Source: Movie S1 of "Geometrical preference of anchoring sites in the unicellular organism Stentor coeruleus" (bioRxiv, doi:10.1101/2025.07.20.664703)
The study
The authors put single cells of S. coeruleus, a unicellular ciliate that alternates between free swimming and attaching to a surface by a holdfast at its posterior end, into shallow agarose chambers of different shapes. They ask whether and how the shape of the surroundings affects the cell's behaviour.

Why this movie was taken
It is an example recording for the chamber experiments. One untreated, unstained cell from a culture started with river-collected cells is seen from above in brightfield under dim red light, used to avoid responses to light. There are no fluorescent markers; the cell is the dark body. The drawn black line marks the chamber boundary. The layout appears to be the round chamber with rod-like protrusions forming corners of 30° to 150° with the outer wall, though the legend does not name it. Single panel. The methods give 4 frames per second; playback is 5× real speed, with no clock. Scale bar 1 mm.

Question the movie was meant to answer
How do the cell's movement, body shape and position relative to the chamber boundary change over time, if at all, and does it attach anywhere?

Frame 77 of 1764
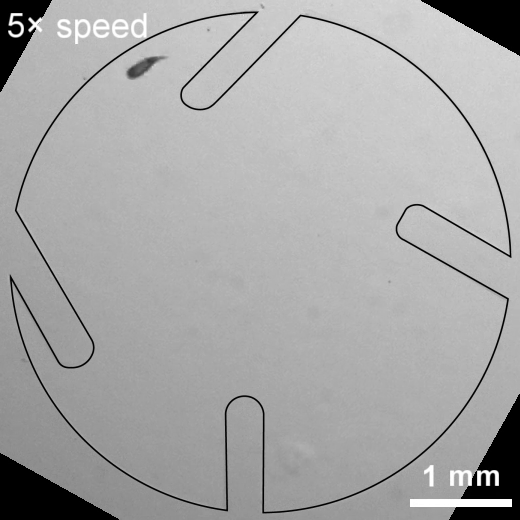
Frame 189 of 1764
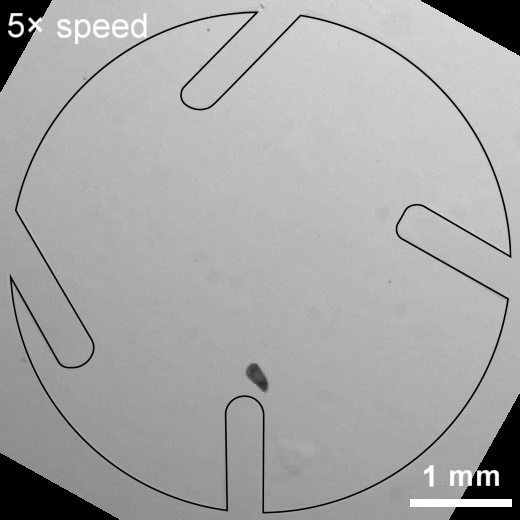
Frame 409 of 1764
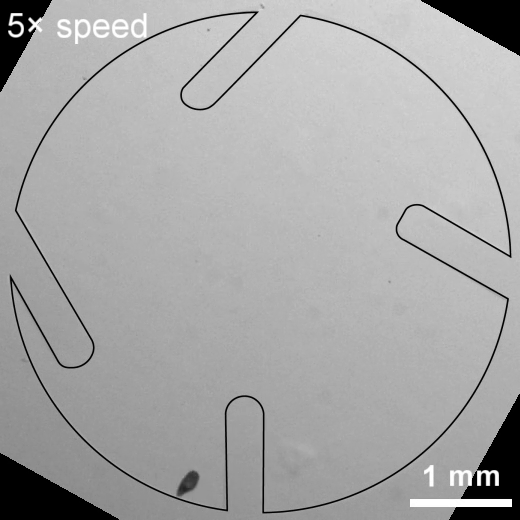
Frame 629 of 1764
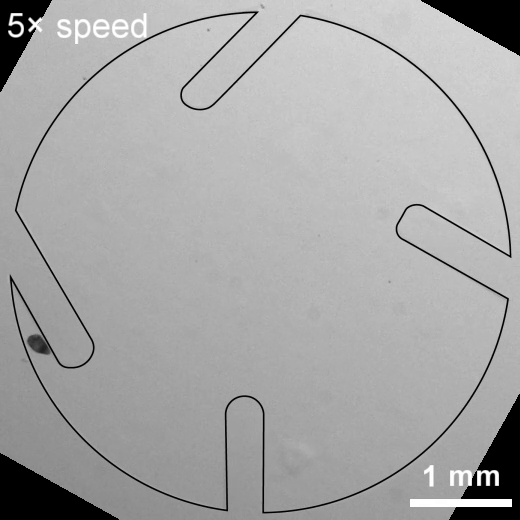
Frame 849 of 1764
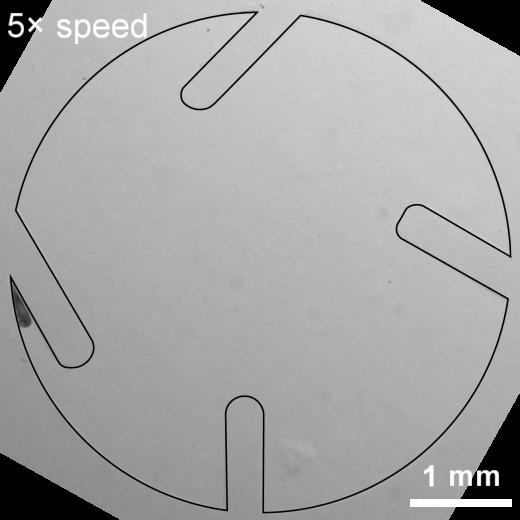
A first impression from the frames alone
The same wedge is left on the first visit but kept on the second, after turning end for end and backing in posterior-first. Seen: the cell is in the wedge at frame 353, is gone by frame 403, is back at frame 453 and stays. Earlier interval tracking showed anterior-inward entry and exit on the first visit. On the second it turned repeatedly at the mouth, then turned its posterior to the apex and backed in. With the same geometry and a different outcome, angle alone does not explain settling. Inference: presenting the holdfast to a narrow gap may be the deciding step, or the cell may have become more ready to attach with time or repeated contact. Backing before adhesion has been described in other Stentor work, but a dependence on visit history would be a separate claim.

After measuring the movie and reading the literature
Stentor leaves a wedge once, later stays
One Stentor cell entered the narrowest corner head-first and left after about 11 s, then came back head-first about 15 s later and eventually attached; only one of its two tail-first moves deep in that corner was followed by attachment, so backing in alone did not decide the outcome in this cell.

What could not be tested comes first: whether visit history, time or tail orientation changes the chance of attachment. That needs many cells scored per visit; here one cell attached once.

Stentor coeruleus swims freely, then attaches by a holdfast at its tail. This recording follows one cell in a chamber with corners of several angles. The first reader noticed that it left the narrowest corner once and later stayed, and suggested that turning and backing in tail-first decided the outcome.

The contrast is real. The cell was in the wedge for about 11 s (frames 325-370), left, returned at frame 430 and remained. The described choreography is only partly right. On the first visit it entered head-first, slid outward tail-first, turned over in the wider part and swam away. On the second it again entered head-first. Five reversals followed: one deep, three near the mouth, and a last one deep, after it had gone back in head-first. The final backing was only about 0.09 mm.

Backing alone did not decide the outcome. Of two tail-first approaches deep in the wedge, only the second was followed by attachment; after the first, of 0.15 mm (frames 514-541), the cell went to the mouth. Polarity is less certain while the cell is compact. In two of four independent clips (S9, S11) cells turned at a corner tip and left. In favour of the first reader, the tail never faced the apex deep in the wedge on the first visit, and a tail holdfast must touch something (established knowledge).

I infer the ordinary wall-following phase before anchoring, with attachment either chance or tied to when elongation begins, about 2.5 min after the cell first shortened. Fig. 3A shows the same slow, variable course. One measurement goes against a changed state: body length was 0.33 mm at both entries, and swimming was slightly faster before the second visit than just before the first (0.31 against 0.21 mm/s). The further shortening came inside the wedge. So stage and chance are not separated, and memory cannot be claimed.

Much is already in print. Movie S7 and Fig. S9C are the first visit itself, rotated by 150 degrees, agreeing to 7.5 um. The legend of Movie S1 covers the anchoring, and Fig. S3 maps backward swimming to narrow corners. The group's 2022 paper (PMC9663998) describes cells going back and forth in a dead end, sometimes swimming backward, then adhering by the posterior. What is left is one cell giving two outcomes in one corner, which is expected if attachment is a preference rather than a rule. Interest is low.

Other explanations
1. Posterior presentation decides (first reader). For: in visit 1 the posterior never faced the apex deep in the wedge (the turn was at 0.62 mm, followed by exit), whereas in visit 2 it did; the last deep turn and 0.09 mm backing precede elongation. Against: of two deep posterior-first approaches only 1 was followed by attachment; S9 and S11 turn at the tip and leave. Probably necessary, not sufficient. About 0.15 as the decider.
2. Visit history or repeated contact. For: the authors propose that repeated contacts trigger the wall-following transition. Against: nothing here separates contacts, visit number and time. About 0.1; untestable with one cell.
3. Chance per visit (about 0.35, counted above). For: the paper reports anchoring rates, not certainties, and a 45-degree corner was also entered and left (frames 253-283). It cannot be rejected with one attachment.
4. Artefact (drift, splice, tracking error, duplicates). Against: fixed boundary and debris, no duplicate frames, visit 1 reproduced as Movie S7. Below 0.02.
5. Geometry alone: one wedge, two outcomes, so angle does not fix a single visit; but the paper claims only a preference.

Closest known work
PMC9663998 (opened), which the source says it extends. Same: S. coeruleus in agarose chambers with crescent dead ends; 'First, the cell encounters the crescent area and goes back and forth ... the posterior shortly elongates and contacts the wall. The cell sometimes swims backward. Then, the posterior region adheres', elongating over 1-2 min, anterior facing away from the dead end. That is the visit-2 sequence. Differs: no comparison of an abandoned and a kept visit to one corner by one cell in the passages read. Left as new: only that contrast and the un-kept deep backing, each n = 1.
PMC4052044 (Paramecium in a dead-ended capillary; search abstract only, not opened). Same: backward swimming in a confined dead end, changing over repeated attempts. Differs: another ciliate, no attachment, no turning room.

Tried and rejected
Tests the claim needs and that could not be run: attachment probability per visit over many cells with geometry, visit number, time and entry orientation as separate terms (only one attaching cell is available); direct sight of holdfast contact (resolution too low). Width and shape skew as polarity inside the wedge: follows the squeezed shape (flips at 340-346 and 442 without a turn in the pictures), rejected for the dark-end sign checked by eye. S7 as a repeat: same event. Polygon-only visit count: gives one unbroken second visit though the cell reached 0.97-0.99 mm from the apex twice, so 'two visits' depends on where the mouth is drawn. Length or speed as proof of a changed state between entries: came out against it (length equal; speed slightly higher). The speed trend's p-value was not relied on. Searches on hierarchy, adhesion and settlement found nothing closer.

